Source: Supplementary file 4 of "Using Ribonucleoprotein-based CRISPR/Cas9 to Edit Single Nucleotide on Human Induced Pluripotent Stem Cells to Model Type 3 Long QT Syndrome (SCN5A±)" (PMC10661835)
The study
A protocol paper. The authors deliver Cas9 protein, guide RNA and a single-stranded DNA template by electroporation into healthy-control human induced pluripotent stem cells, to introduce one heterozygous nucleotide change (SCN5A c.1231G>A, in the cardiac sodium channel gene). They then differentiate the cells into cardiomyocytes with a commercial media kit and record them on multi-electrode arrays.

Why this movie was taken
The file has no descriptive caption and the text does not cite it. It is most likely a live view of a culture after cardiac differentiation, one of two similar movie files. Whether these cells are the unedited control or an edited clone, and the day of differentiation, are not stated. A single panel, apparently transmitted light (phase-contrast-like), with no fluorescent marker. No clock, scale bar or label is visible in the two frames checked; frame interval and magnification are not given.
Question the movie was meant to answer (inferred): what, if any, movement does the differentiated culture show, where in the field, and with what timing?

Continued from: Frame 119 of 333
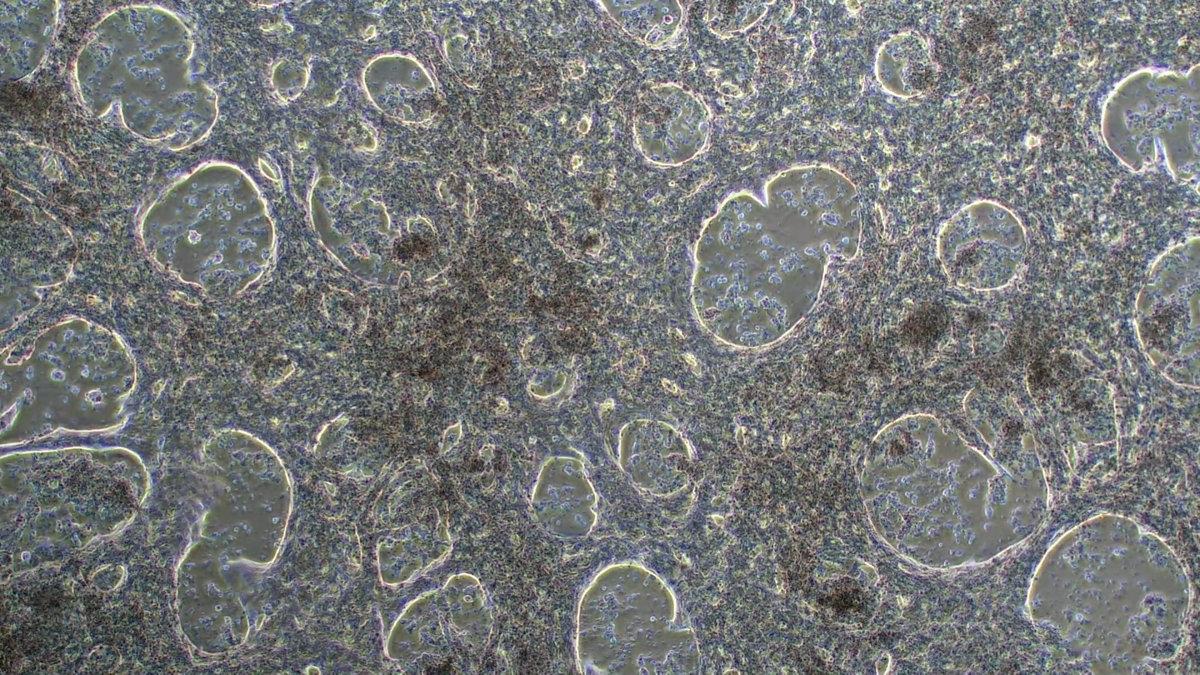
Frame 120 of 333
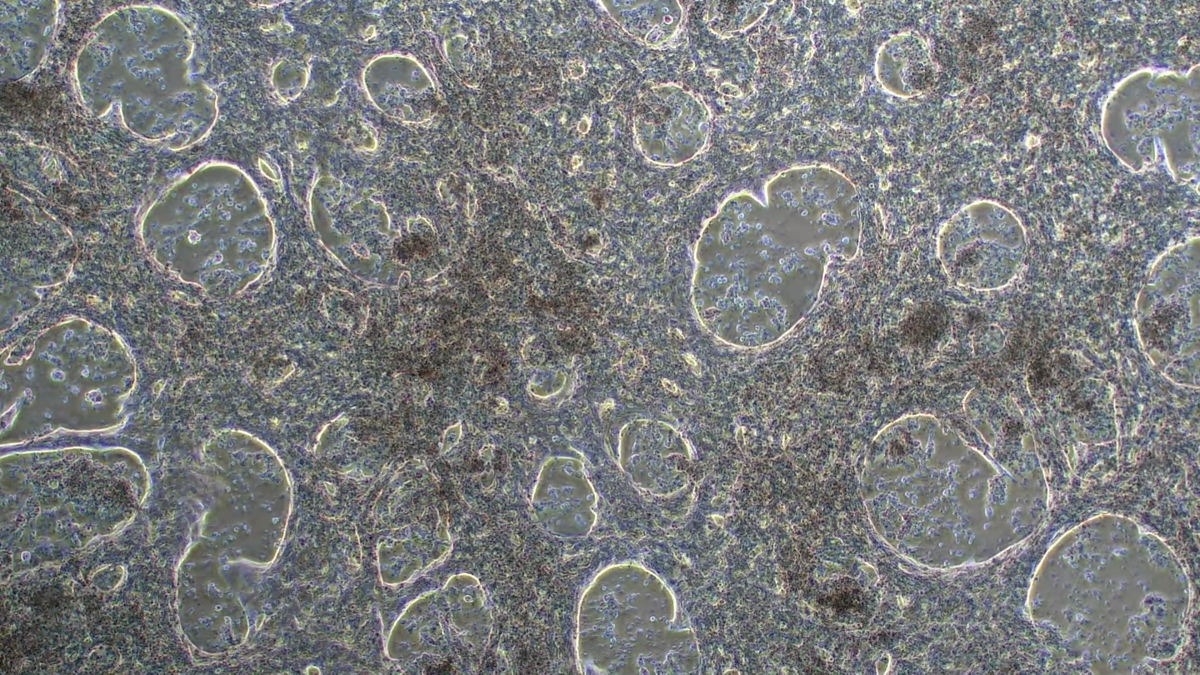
The sheet shows no resolvable movement over this single frame. Rims around the central patch, the dense spot above it and the small slit-like openings below it all keep their positions, as do the notches of the larger openings. Only the fine grain of the patch changes, without any shared direction of movement, and compression could account for that.

The cells remain in the narrow-opening state reached at frame 117. If that is the relaxed state, cytosolic calcium is low, few myosin heads hold actin, and pacemaker currents may be carrying some cells back toward threshold. If it is the contracted state, calcium is still high and myosin is holding the tissue short. The lack of further change shows that the quick return was complete, but one frame cannot tell these two apart.

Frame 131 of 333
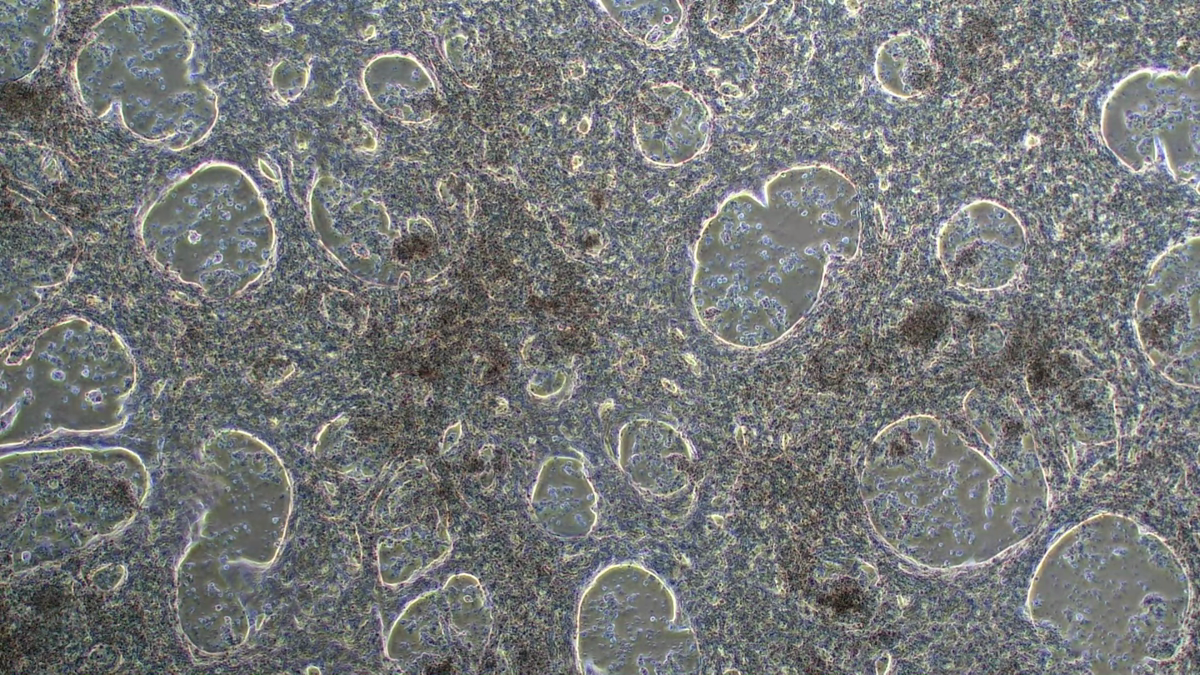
The sheet stays in its narrow-opening state, with only a slow creep too small to see by eye. Around the notched opening and the small round one beside it, the rims, the dense cluster between them and the cells or remnants inside keep their positions throughout. The upper rim of the large opening below them may shift very slightly by the end, but by no more than the flicker between neighbouring frames, so it does not count as a new movement.

This quiet stretch is on schedule. The narrow-opening phase began at frame 117 and has now lasted about 14 frames, close to the 15 or 16 of each earlier one, and the last widening began about 32 frames ago, within the spacing of recent cycles. If the cells are relaxed, pacemaker currents are probably bringing the driving cells toward threshold; if they are holding a contraction, calcium clearance should soon let them go. Nothing suggests a missed beat or failed conduction, and nothing links the spacing to sodium channel function.

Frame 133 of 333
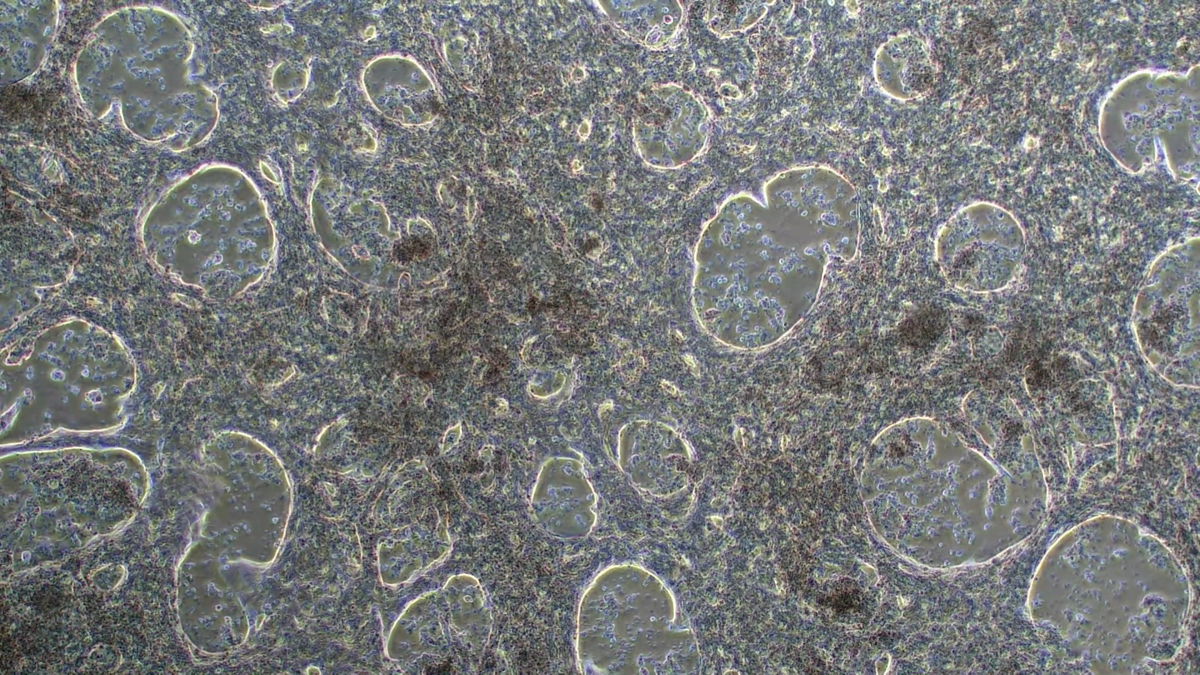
The sheet starts its fifth widening, on schedule. Tissue above and to the left of the thick central patch begins to move in frame 132, and in the next frame the sheet covers more than half of its displacement: dense spots, bright structures and rims above the patch step toward it, while left rims of openings near the right margin shift toward the middle of the sheet. Openings below the patch lag, and the opening at the left margin barely moves. These converging directions show tissue deforming, not a stage shift.

If this is shortening, an action potential has probably just triggered calcium release, engaging myosin across coupled cells, and the delay below the patch reflects later excitation or passive dragging. If it is relaxation, calcium clearance is letting different regions go at slightly different times.

The widening comes about 33 frames after the previous one, and the narrow-opening phase again lasted about 16 frames. The pattern of movement matches the start of the widening at frame 70.

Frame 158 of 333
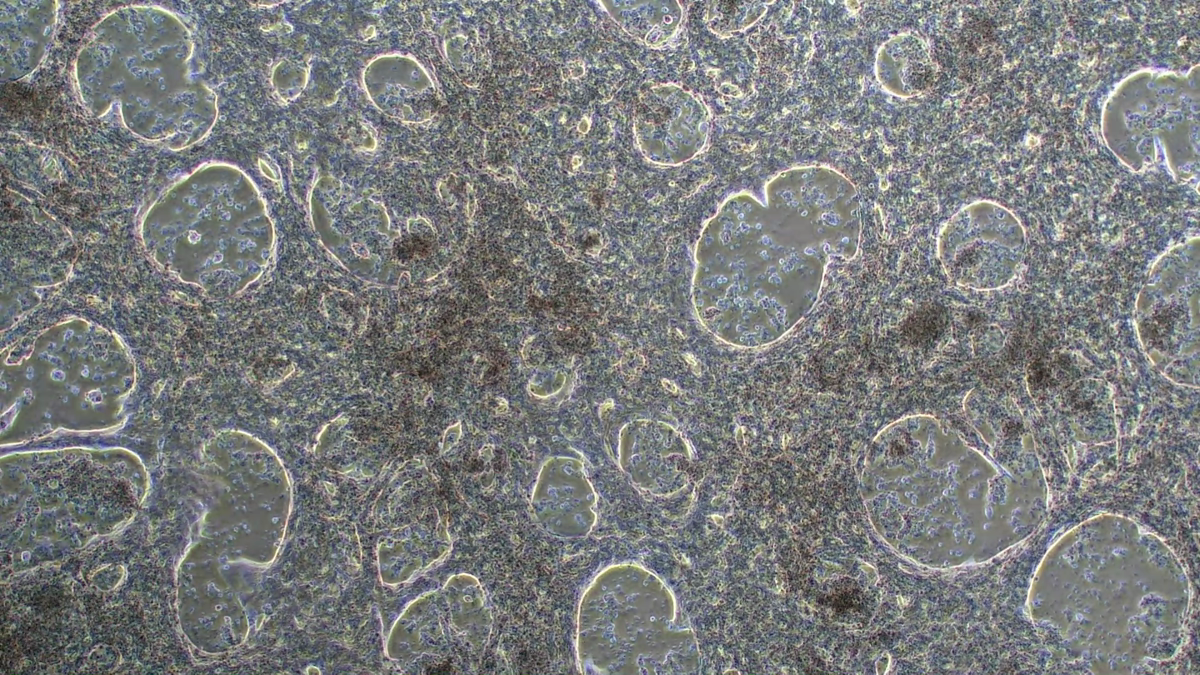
The sheet finishes the widening begun at frame 133, holds it to frame 147, and then returns abruptly over about three frames. The dense cluster beside the notched opening, the dense spot above the thick central patch and nearby bright structures ease back from the patch, and left rims of openings near the right margin move into their openings. This reverses the converging movement fully, while the left-margin opening barely moves, so it is a complete cycle of tissue deformation, not a stage shift. From about frame 150 the sheet keeps its narrow-opening outline.

If the widened state is the contracted one, falling cytosolic calcium has let myosin detach, and stretched matrix and passive neighbours are restoring tissue length. If it is the relaxed one, a new beat has just shortened the cells and its force is being held.

The widened phase lasted about 15 frames. The repeating alternation now supports a sustained rhythm with modest variation, though it says nothing about sodium channel function.

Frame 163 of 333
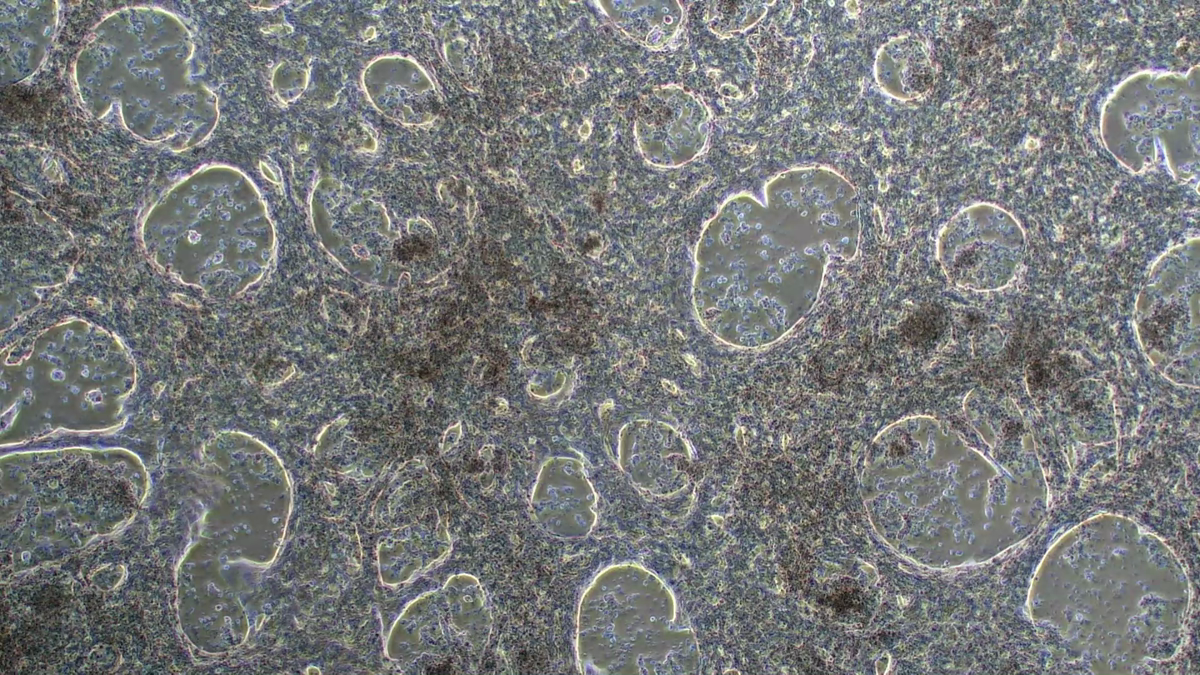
The sheet begins its sixth widening at the end of this interval and is about halfway through it at the last frame. Over the last two frames the dense spot, bright structures and several opening rims above the thick patch step toward it, while the left-margin opening and those below the patch have barely started. This repeats the order seen at frames 70 and 133, with tissue above and to the left of the patch leading, so the same cells probably lead each time and move their neighbours.

If this is shortening, the driving cells have reached threshold again and triggered calcium release has engaged myosin. If it is relaxation, this is the region that clears calcium first.

The widenings now fall near frames 13, 35, 71, 100, 133 and 164. After the short first cycle, the gaps are about 29 to 36 frames, a fairly regular rhythm. The narrow-opening phase is again about 16 frames, while the widened phase varies between beats.

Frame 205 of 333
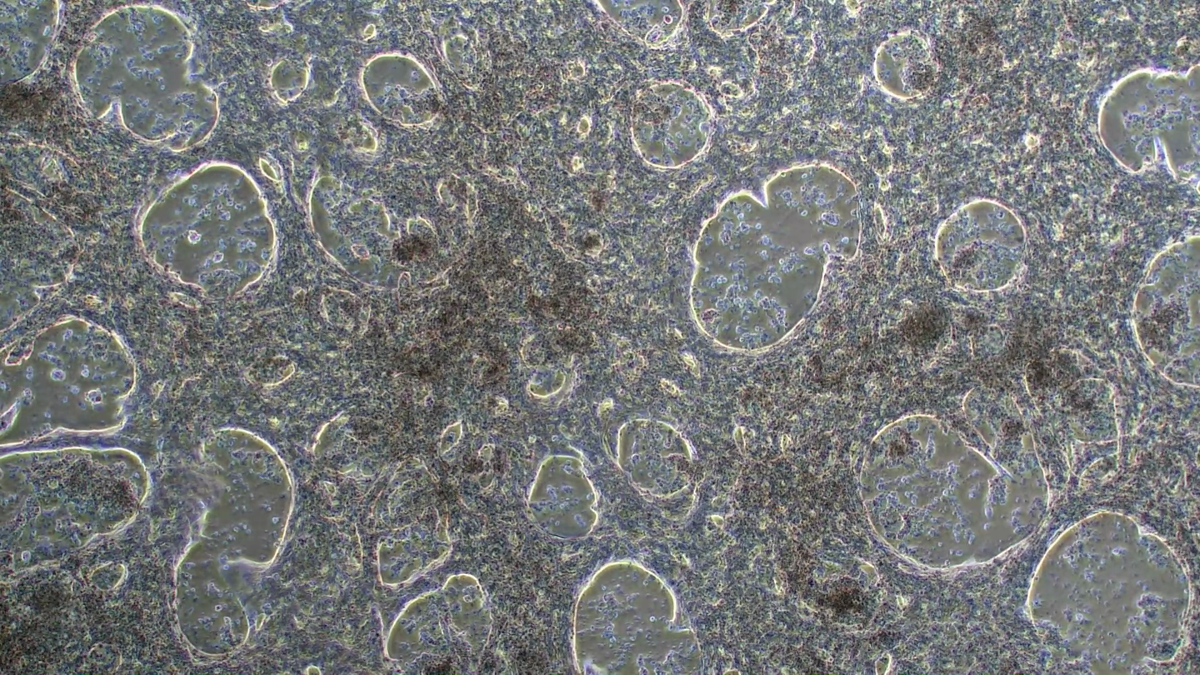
The sheet completes one cycle and begins the next. The widening that started at frame 163 is held until 181; at frames 182 to 183 the openings narrow abruptly, and the dense cluster beside the notched opening, the dense spot and the bright structures above the thick patch ease away from it. They hold nearly still for about 16 frames. Near frame 199 the openings widen again, and they are still wide at the last frame, with the lower rim of the notched opening back at the position it reached in every earlier widening.

If the widened state is shortening, calcium was cleared near 182 and released again near 199; if it is the relaxed state, the cells were triggered near 182 and let go near 199. Either way the movement is a confirmed, repeated beat.

The gap between widenings is about 35 frames, within the earlier range. Underneath the beating, the whole sheet has slid slowly and very slightly sideways since the first frame, which explains the shared shift reaching the left margin.

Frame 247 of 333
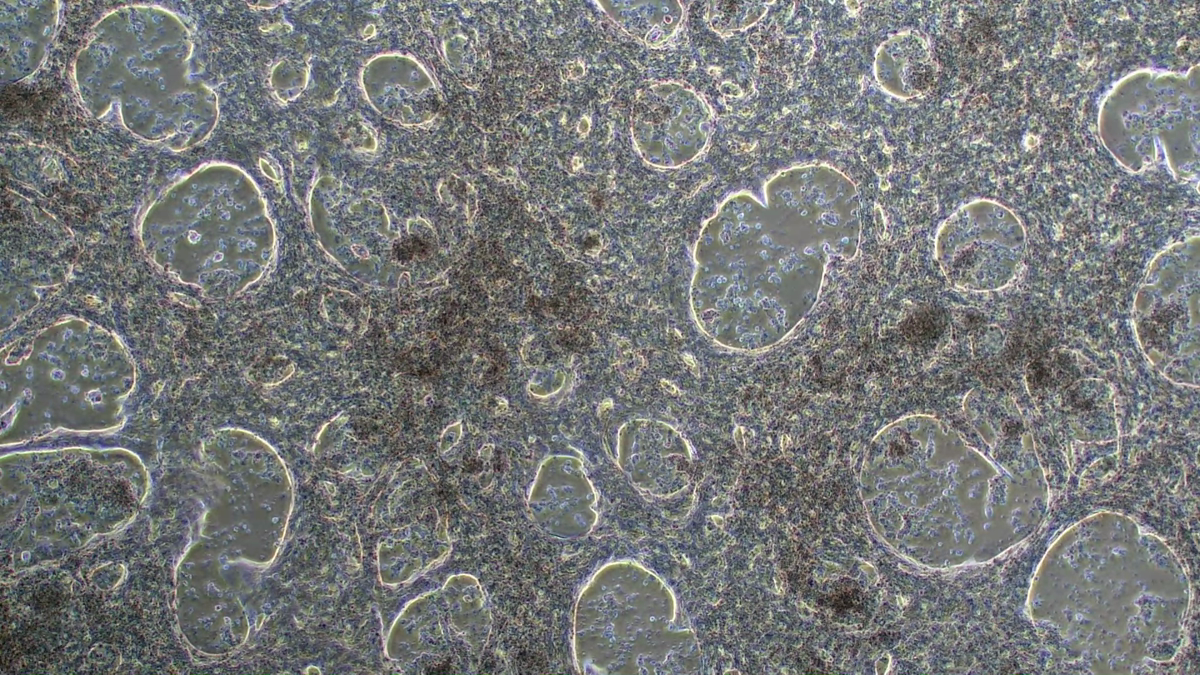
The sheet goes through a full cycle here. Its openings stay wide until about frame 221, narrow within three frames to their usual outline, keep it for about 17 frames, and widen again across frames 238 to 241. The notched opening's lower rim, the small round opening beside it and the openings near the right margin all move by their usual amounts. At frame 247 the sheet is wide again, so it matches frame 205 only because both frames fall in the same phase.

This confirms that the widening near 199 belonged to a beat. If the cells shorten when the openings widen, they stayed short for about 24 frames, the longest so far; if they shorten when the openings narrow, this was a longer pause before the next depolarisation, and the contraction itself kept its usual length.

The gap between widenings has grown to about 41 frames, from 29 to 36 over the preceding cycles. The rhythm is slowing modestly, mainly by lengthening the widened phase; repeated rim movements of full size rule out a mere refresh of image texture.

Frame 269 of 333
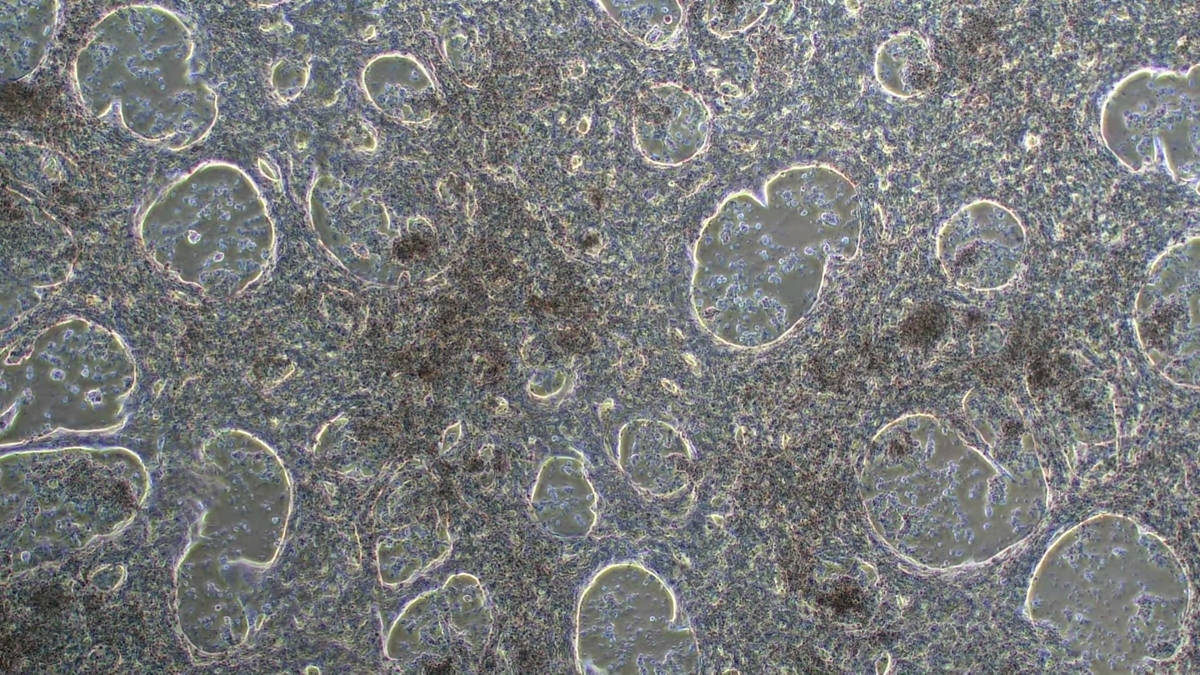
The sheet stays in its widened state through frame 264, then narrows abruptly over about two frames. The left rims of the openings just right of and below the thick central patch, and of the one at the upper right margin, move inward; the lower rim of the notched opening rises by its usual amount; the left-margin opening barely moves and every notch persists. The step is the same as in the earlier returns, so it is another confirmed half-cycle, not a focus change.

If the cells were contracted, myosin is now detaching as calcium is cleared, letting stretched matrix and passive neighbours spring back. If they were relaxed, an action potential has just triggered shortening, probably nearly together across coupled cells because the rims step within about a frame of one another.

The widened phase lasted about 25 frames, similar to the previous one and longer than those before it. The time since the last narrowing, about 43 frames, is the longest yet, so the slower rhythm continues. Without a frame interval this cannot become a rate or test repolarisation.

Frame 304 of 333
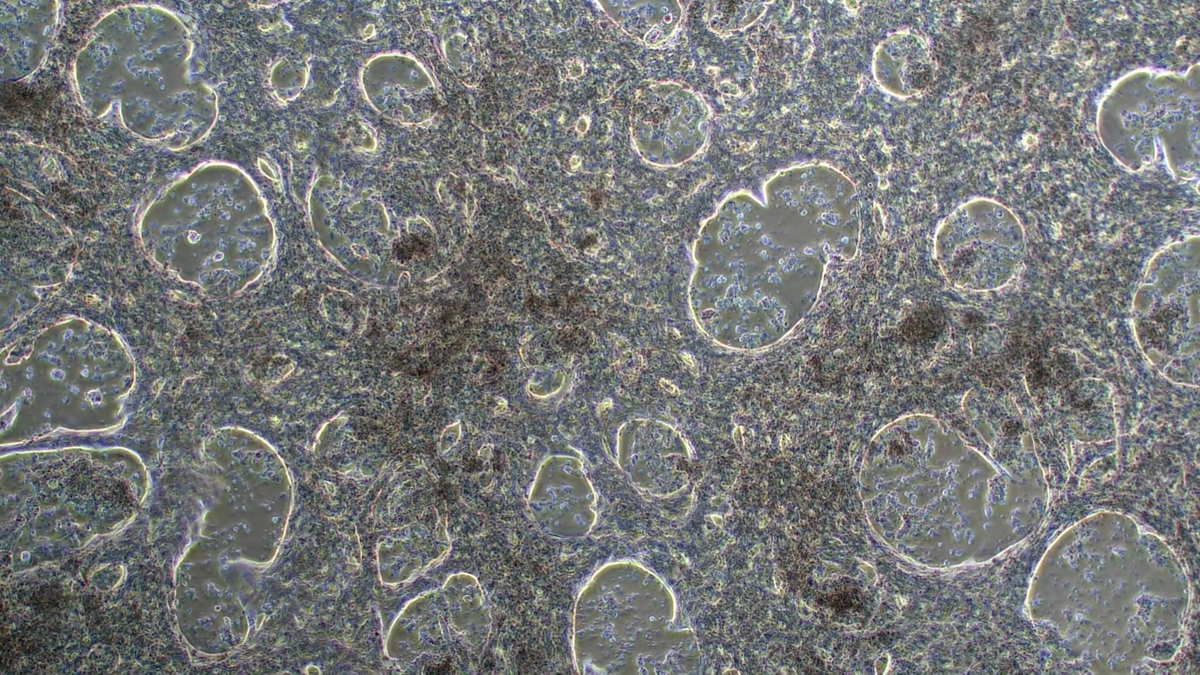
The sheet makes one more full displacement. Its openings stay narrow until about frame 280, widen within about two frames near 281, hold that state through frame 303 with only a slow creep, and begin to narrow at the very end. During the widening, left rims of the small round opening and of those at the right margin draw toward the central tissue, with the dense cluster and bright cell near them. At frame 304 the tissue has covered only the first part of the return; there is no second pull.

If widening is shortening, calcium release re-engaged myosin near 281 and the cells held a plateau of about 23 frames. If it is relaxation, the fast release near 281 was followed by slow lengthening until the next trigger; human iPSC-cardiomyocyte sheets do show fast and slow relaxation phases (PMC7511828).

The narrow-opening phase again lasted about 16 frames and the gap between widenings about 42. Cycles have stayed longer than in the first part of the movie.

